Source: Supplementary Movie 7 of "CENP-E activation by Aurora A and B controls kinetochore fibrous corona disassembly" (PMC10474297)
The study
The authors use mutants, RNAi and inhibitors in dividing human cells to test how phosphorylation of CENP-E, a plus-end-directed microtubule motor found at kinetochores, affects the outermost kinetochore layer, the fibrous corona.

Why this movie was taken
It compares two CENP-E inhibitors, with and without low-dose nocodazole, used to slow microtubule poleward flux. GSK923295 locks CENP-E on microtubules in a rigor-like state; Cmpd-A competes with ATP without increasing microtubule binding. U2OS cells express wild-type GFP-CENP-E and are held in metaphase with MG132. Four rows, top to bottom: GSK923295 + MG132; the same + Noc (20 nM nocodazole); Cmpd-A + MG132; the same + Noc. Left: GFP-CENP-E in grey. Right: merge with GFP-CENP-E green, DNA (H2B-RFP) blue, microtubules (SiR-tubulin) red. Spinning-disk confocal maximum projections of planes 1 µm apart. Clock is hour:min, 00:00 to 00:18, 10 frames (about 2 min apart if evenly spaced). How 00:00 relates to inhibitor addition is not certain. No scale bar.

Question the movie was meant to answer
Where is GFP-CENP-E over time under each inhibitor, and does low-dose nocodazole make any difference?

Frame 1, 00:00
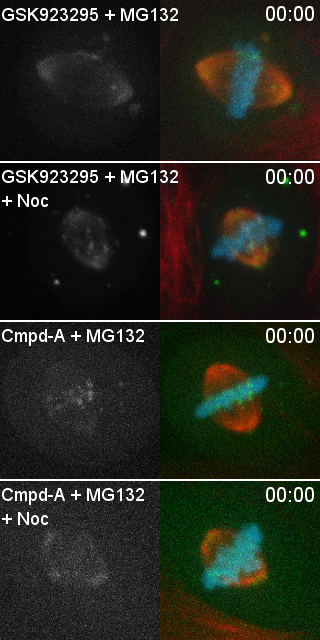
In each of these metaphase cells, paired kinetochores hold the chromosomes at the equator of a bipolar spindle, and MG132 blocks the proteasome, so anaphase cannot begin. CENP-E normally docks in the kinetochore's fibrous corona and walks toward microtubule plus ends, helping to bring chromosomes to the equator. Spindle microtubules meanwhile flux poleward, so a motor locked onto the lattice should be carried to the poles, away from its kinetochores. One that is merely denied ATP, without tighter binding, should be carried less. Low-dose nocodazole tests whether flux does the carrying.

The four cells already differ. With GSK923295, GFP-CENP-E lies along the spindle and is concentrated at both poles, with only faint signal near the plate, so redistribution had probably begun before 00:00. With nocodazole added, the motor forms spots and streaks throughout a shorter spindle, without such clear polar caps, as slower transport would predict. With Cmpd-A, GFP-CENP-E sits in puncta along the aligned chromosomes, most likely at kinetochores. In Cmpd-A plus nocodazole, it is weak and diffuse over the spindle, somewhat stronger toward the poles, so kinetochore retention is not evident there. Both nocodazole spindles are compact with broader, less orderly plates, consistent with perturbed microtubule dynamics. Each condition is one cell, and starting GFP levels may differ.

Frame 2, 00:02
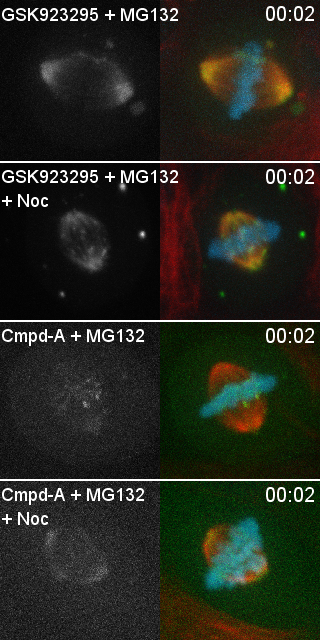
GSK923295 is still loading CENP-E onto the spindle. In the cell without nocodazole, GFP-CENP-E has brightened sharply at both poles within about two minutes and stays weak at the plate, so motor is reaching the poles faster than it leaves. U2OS flux is known to run at roughly half a micron or more per minute, so flux could move locked motors an appreciable part of a half-spindle in this time. Some of the gain may be cytoplasmic motor captured directly by the dense polar microtubules.

With nocodazole, CENP-E also increases, but as streaks along microtubule bundles through much of the spindle, with some enrichment now toward the ends. Nocodazole therefore does not prevent lattice binding, and any block on poleward transport looks partial.

With Cmpd-A, puncta persist at and beside the plate, the clearest just to one side of it. These could be kinetochores or motor beginning to leave them. Cmpd-A plus nocodazole is essentially unchanged, with faint motor toward the poles.

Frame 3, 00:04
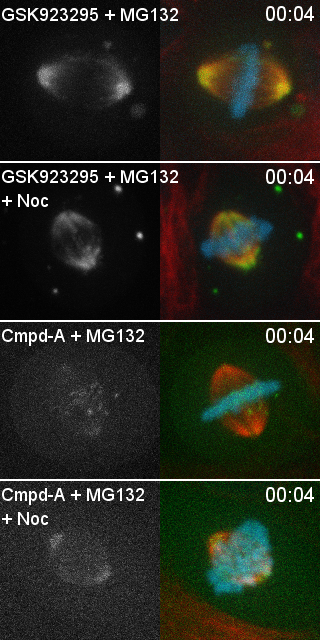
With GSK923295 alone, locked CENP-E keeps building up at the poles, and the last kinetochore-like puncta at the edge of the plate fade out. The half-spindles have not emptied: their signal rises slightly while the caps gain about a third, so motor is still being added to the lattice as well as reaching the poles. Cytoplasmic signal has been falling since 00:00, so captured cytoplasmic motor is a likely source. The chromosomes stay in a tight plate, so the aligned state does not visibly need CENP-E at the kinetochores over these minutes.

With nocodazole, streaks persist across the spindle and more motor has collected at both ends. Nocodazole therefore does not stop polar loading; residual flux, direct capture at the poles or dynein, which is known to strip corona proteins poleward, could supply it.

With Cmpd-A, puncta remain around the plate and most motor is still near kinetochores, but a faint haze now marks one half-spindle and its pole. The brightest spot lies a little farther from the plate than two minutes ago. In Cmpd-A plus nocodazole, two faint polar patches are slightly clearer, while the chromosomes have spread from a bar into a rounded mass and the poles have hardly approached each other. The plate is tilting in projection, losing order, or both. Motor can thus be polar without GSK923295.

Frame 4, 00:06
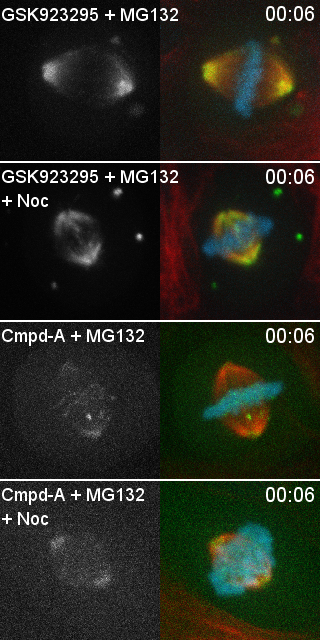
With GSK923295, most of the locked CENP-E is now at the poles, and the caps are still gaining, though more slowly. The half-spindles hold about the signal they had two minutes ago while the plate stays nearly empty. Motor therefore probably still enters along the half-spindle about as fast as it is delivered to the poles. In nocodazole, CENP-E brightens further at both ends and still coats bundles that reach back toward the chromosomes. That fits slowed transport, but this compact spindle also overlaps its chromosomes in projection.

The Cmpd-A cell changes most. Puncta around the plate are weaker than at 00:00, CENP-E now clearly marks one pole and very faintly the other, and the bright spot in the stronger half-spindle has moved about halfway from plate to pole. Some motor is therefore reaching the poles, perhaps carried by dynein as stripped corona material or by flux. The spot may be such a fragment or a kinetochore off the plate. In Cmpd-A plus nocodazole, both weak polar patches brighten a little more, so motor is gathering slowly there too.

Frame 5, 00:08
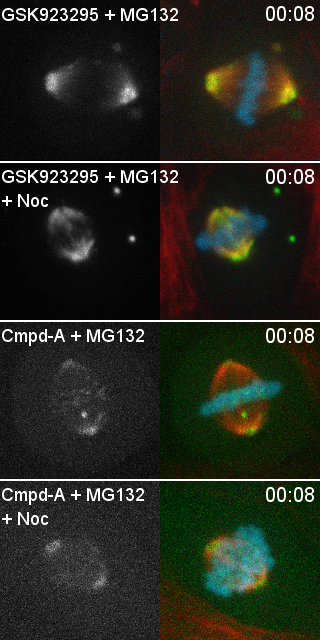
Without nocodazole, GSK923295-locked CENP-E is still loading slowly: the caps brighten again while the half-spindles hold steady and the plate region stays nearly empty. Loading was fast early and has now slowed. Cytoplasmic signal is lower than at the start, so a shrinking free pool probably limits further loading, more than emptying of an equator that held little motor to begin with.

With nocodazole, CENP-E keeps brightening in broad crescents at the spindle ends, stronger at one, and the middle of the spindle is not clearing: streaks still run back over the chromosomes. The two ends have also begun to draw together in projection and the plate looks slightly wider, so the spindle is shortening, tilting or both. Part of the signal over the chromosomes may therefore be motor lying above or below them.

In Cmpd-A, CENP-E forms a clearer patch at one pole and a faint one at the other, while puncta remain around the plate, so polar gain coexists with retention. The bright spot kept its distance from the nearby pole over this interval, so an off-plate kinetochore or a stationary aggregate is as possible as a travelling fragment. In Cmpd-A plus nocodazole, the weak polar patches again gain a little.

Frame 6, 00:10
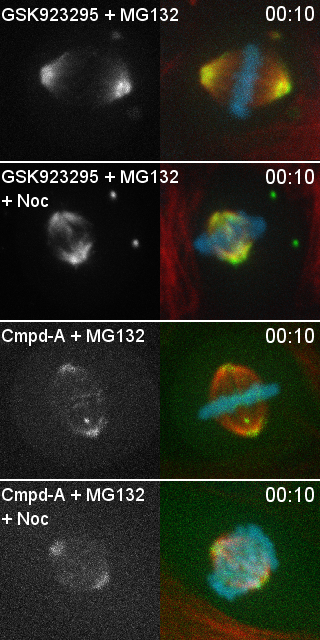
With GSK923295 alone, locked CENP-E approaches a steady distribution: both polar caps persist, one still brightening slightly, the motor tapers off along the half-spindles and the equator stays almost empty, while the chromosomes hold a tight plate. Poles that keep their motor this long suggest it either stays bound there or is replaced as fast as it is lost. With nocodazole, CENP-E still brightens in broad crescents at the ends, with streaks running back among the chromosomes. The plate now looks wider and the ends closer, so a changing view of the spindle could also keep motor over the chromosomes; the lack of clearing is not by itself a measure of transport.

The clearest change is with Cmpd-A. Both poles now carry visible CENP-E, the weaker one about twice as strongly as before, while a thin row of faint signal remains at the plate, probably the kinetochore-retained fraction. The bright spot has edged closer to its pole, so a poleward-moving fragment becomes plausible again, though one small, slow step could also be kinetochore or spindle movement. In Cmpd-A plus nocodazole, one polar patch gains slightly and the other holds.

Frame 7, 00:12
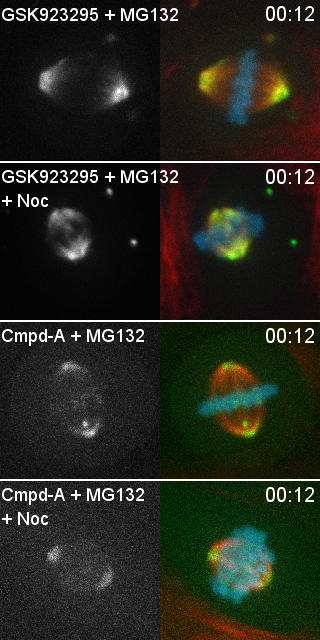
Under Cmpd-A, the poles keep gaining CENP-E. The stronger patch grows most, while signal averaged over the plate hardly changes and the thin row there breaks into fainter, scattered puncta. The polar gain is therefore larger than any visible loss at the plate, and much of it probably comes from cytoplasmic or turning-over motor, not from emptying kinetochores alone. The bright spot has closed on its pole for a second interval running, which favours a poleward-moving particle over a stationary aggregate. Dynein could be carrying stripped corona material, but dynein can move much faster than this, so a slow drift on fluxing microtubules or a wandering kinetochore remains possible.

In Cmpd-A plus nocodazole, the polar patches are more compact and stand out better from the spindle, especially the one that gained most in this interval. Motor has been accumulating there gradually, so low-dose nocodazole does not prevent polar enrichment in this cell.

The GSK923295 cell without nocodazole is nearly unchanged, with polar caps and an empty equator. With nocodazole, the crescents brighten slightly and streaks persist among the chromosomes, over an ever wider-looking plate. The difference between them persists, but so does the difference in how the spindles are seen.

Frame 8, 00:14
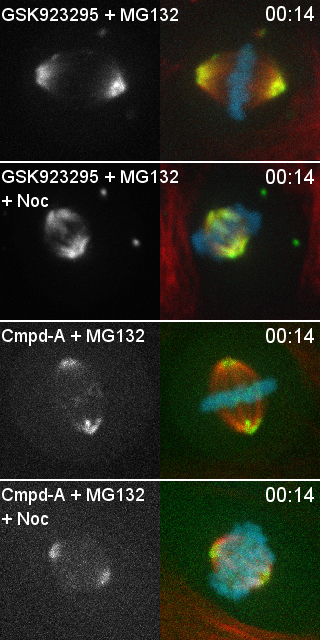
Under Cmpd-A, CENP-E has gathered further at the pole next to the bright spot, which now merges with the polar signal. Together they make a V opening toward the chromosomes: the spot forms one arm, and motor along the edge of the converging microtubules forms the other. This third small step in the same direction strengthens the case for a poleward-moving particle, possibly corona material nearing the pole, although in a projection it could simply come to overlap the patch. The opposite pole has changed little, so the two half-spindles are unequal. A few faint puncta persist around the plate, probably the remaining kinetochore-bound motor.

In Cmpd-A plus nocodazole, both polar patches gain a little more. With GSK923295 alone, the caps and empty equator persist. With GSK923295 and nocodazole, streaks still run among the chromosomes, and motor signal over the spindle's middle rises as the poles draw closer in projection. Some locked motor may be on microtubules that barely flux, but a spindle tilting or shortening would also bring polar motor over the chromosomes, so the lack of clearing cannot be assigned to flux alone.

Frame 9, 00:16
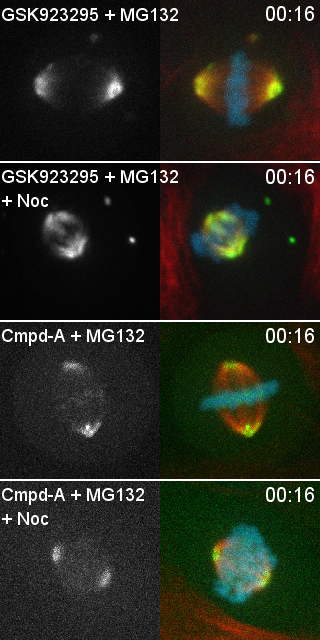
CENP-E changes little in this interval, with no clear new transfer between kinetochores and poles in any cell. With GSK923295 alone, the spindle has turned slightly as a unit, poles and plate together, while both polar caps and the empty equator are kept. The locked motor therefore moves with the polar microtubules, as expected if it is bound to them. Cortical dynein pulling on astral microtubules commonly causes such rocking, but the forces are not visible here.

With nocodazole, CENP-E still forms crescents and streaks among the chromosomes. The contrast with the other GSK923295 cell holds, although the spindle ends keep drawing together in projection.

Under Cmpd-A, the stronger pole keeps its uneven patch, and the bright spot, now very close to the pole, is nearly lost within it. That fits a particle that has drifted slowly over about half of the half-spindle since 00:02, although its arrival at the pole is not resolved. Faint signal remains near the plate, so kinetochore loss looks incomplete. Cmpd-A plus nocodazole keeps both polar patches, with at most a slight further gain.

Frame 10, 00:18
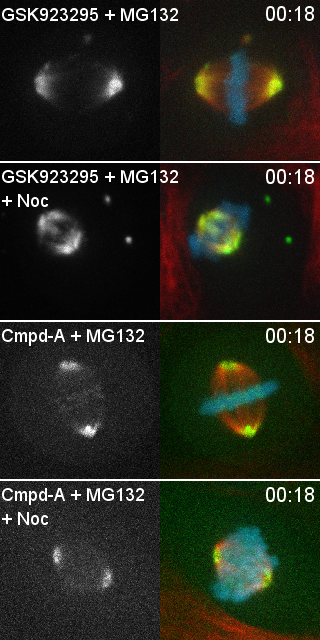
The movie ends with all four cells still in metaphase but not all at steady state. Under Cmpd-A, CENP-E brightens again at both poles, so loading continues, while faint signal remains at the plate, probably at kinetochores. Cmpd-A plus nocodazole keeps its two compact polar patches. GSK923295 alone holds its caps without further gain. In GSK923295 with nocodazole, the compact spindle shifts and turns within the cell and carries its chromosomes, crescents and streaks with it, so the locked motor is still bound to spindle microtubules and nocodazole has not released it.

Over 18 minutes, GSK923295 loaded the poles quickly and kept the equator nearly clear. With nocodazole, polar signal rose over a similar time, but motor still lies among the chromosomes. That could reflect slowed flux. However, the poles have drawn about a quarter closer in projection and the plate has widened, so tilt or shortening also puts motor over the chromosomes.

Under Cmpd-A, CENP-E reached the poles more slowly, and low-dose nocodazole did not stop it. A flux-independent route such as dynein stripping may contribute, but this movie marks neither dynein nor flux, and each condition is one cell.

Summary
CENP-E normally docks in the kinetochore's fibrous corona and walks toward microtubule plus ends. Poleward flux or dynein can carry it the other way when its own motility fails. MG132 kept all four cells in metaphase.

With GSK923295, CENP-E was already on the spindle at 00:00. Polar signal doubled by 00:02, and the last puncta beside the plate were gone by 00:04. The caps grew more slowly until about 00:14 while the half-spindles held a steady level and the equator stayed nearly empty. With nocodazole, it brightened along microtubules and gathered into broad crescents until about 00:16, but streaks remained over the chromosomes through 00:18.

With Cmpd-A, puncta sat along the plate at 00:00, most likely at kinetochores, and became fainter over the next few minutes. One pole was clearly marked by 00:06 and both by 00:10, and both were still gaining at 00:18, with faint plate signal left. With nocodazole, weak polar signal at 00:00 rose gradually, roughly threefold by 00:18, into two compact patches. Plates stayed tight in both cells without nocodazole. In Cmpd-A plus nocodazole, the chromosomes spread from a bar into a rounded mass by 00:04. In GSK923295 plus nocodazole, the poles drew about a quarter closer in projection, mostly after 00:04, as the plate widened.

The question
The movie answers partly. CENP-E became enriched at the poles under both inhibitors: quickly with GSK923295 (most of the gain by 00:08) and more slowly with Cmpd-A (clear from 00:06 and unfinished at 00:18). The untreated metaphase cell in the paper's Supplementary Movie 9 shows no such polar caps, so the enrichment goes with inhibition. Tight microtubule locking does not appear to be required for it.

Nocodazole did not prevent it with either drug. With GSK923295 the pattern was broader and less cleared at the equator, as slower flux would predict, but the spindle was also shorter and increasingly foreshortened, which puts polar motor over the chromosomes. In monopolar cells, polar CENP-E under GSK923295 did not need ZW10, and flux was suggested as the carrier (PMC10630089). With Cmpd-A, polar patches formed despite nocodazole, which suggests a flux-independent route such as dynein. In Supplementary Movie 8, Cmpd-A loads the poles of a prometaphase cell, but without Spindly, a dynein adaptor, CENP-E stays as separate puncta. One cell per condition, no flux measurement and an uncertain drug time prevent a firm mechanism.

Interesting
First, with GSK923295, spindle CENP-E rose strongly between 00:00 and 00:08, although little was visible at the plate beforehand, and cytoplasmic signal fell over the same minutes. Under Cmpd-A, polar signal also rose while the average plate signal changed little after 00:02. Much of the polar motor may therefore come from cytoplasm, not from kinetochores, although bleaching could add to the cytoplasmic fall. Confidence is moderate; photoactivating GFP-tagged motor at kinetochores or in cytoplasm would separate the sources.

Second, under Cmpd-A, one pole ended brighter than the other, and a bright spot left the plate side of that half-spindle around 00:02 and drifted poleward, pausing between 00:06 and 00:08 and merging with the polar patch from 00:14. It took about 14 minutes to cross half of the half-spindle, far slower than free dynein. It could be a corona fragment, but a wandering kinetochore or an aggregate could also explain it, and the untreated cell in Supplementary Movie 9 shows a bright spot in a half-spindle too. Confidence is low; fast imaging with Spindly or ZW10 and a kinetochore marker, with and without dynein inhibition, would test this.

Third, the plates without nocodazole stayed tight while plate CENP-E was sparse. Established attachments may hold alignment without much kinetochore CENP-E over these minutes. Confidence is moderate for the observation, low for the cause; acute CENP-E degradation after alignment, with longer tracking, would test it.

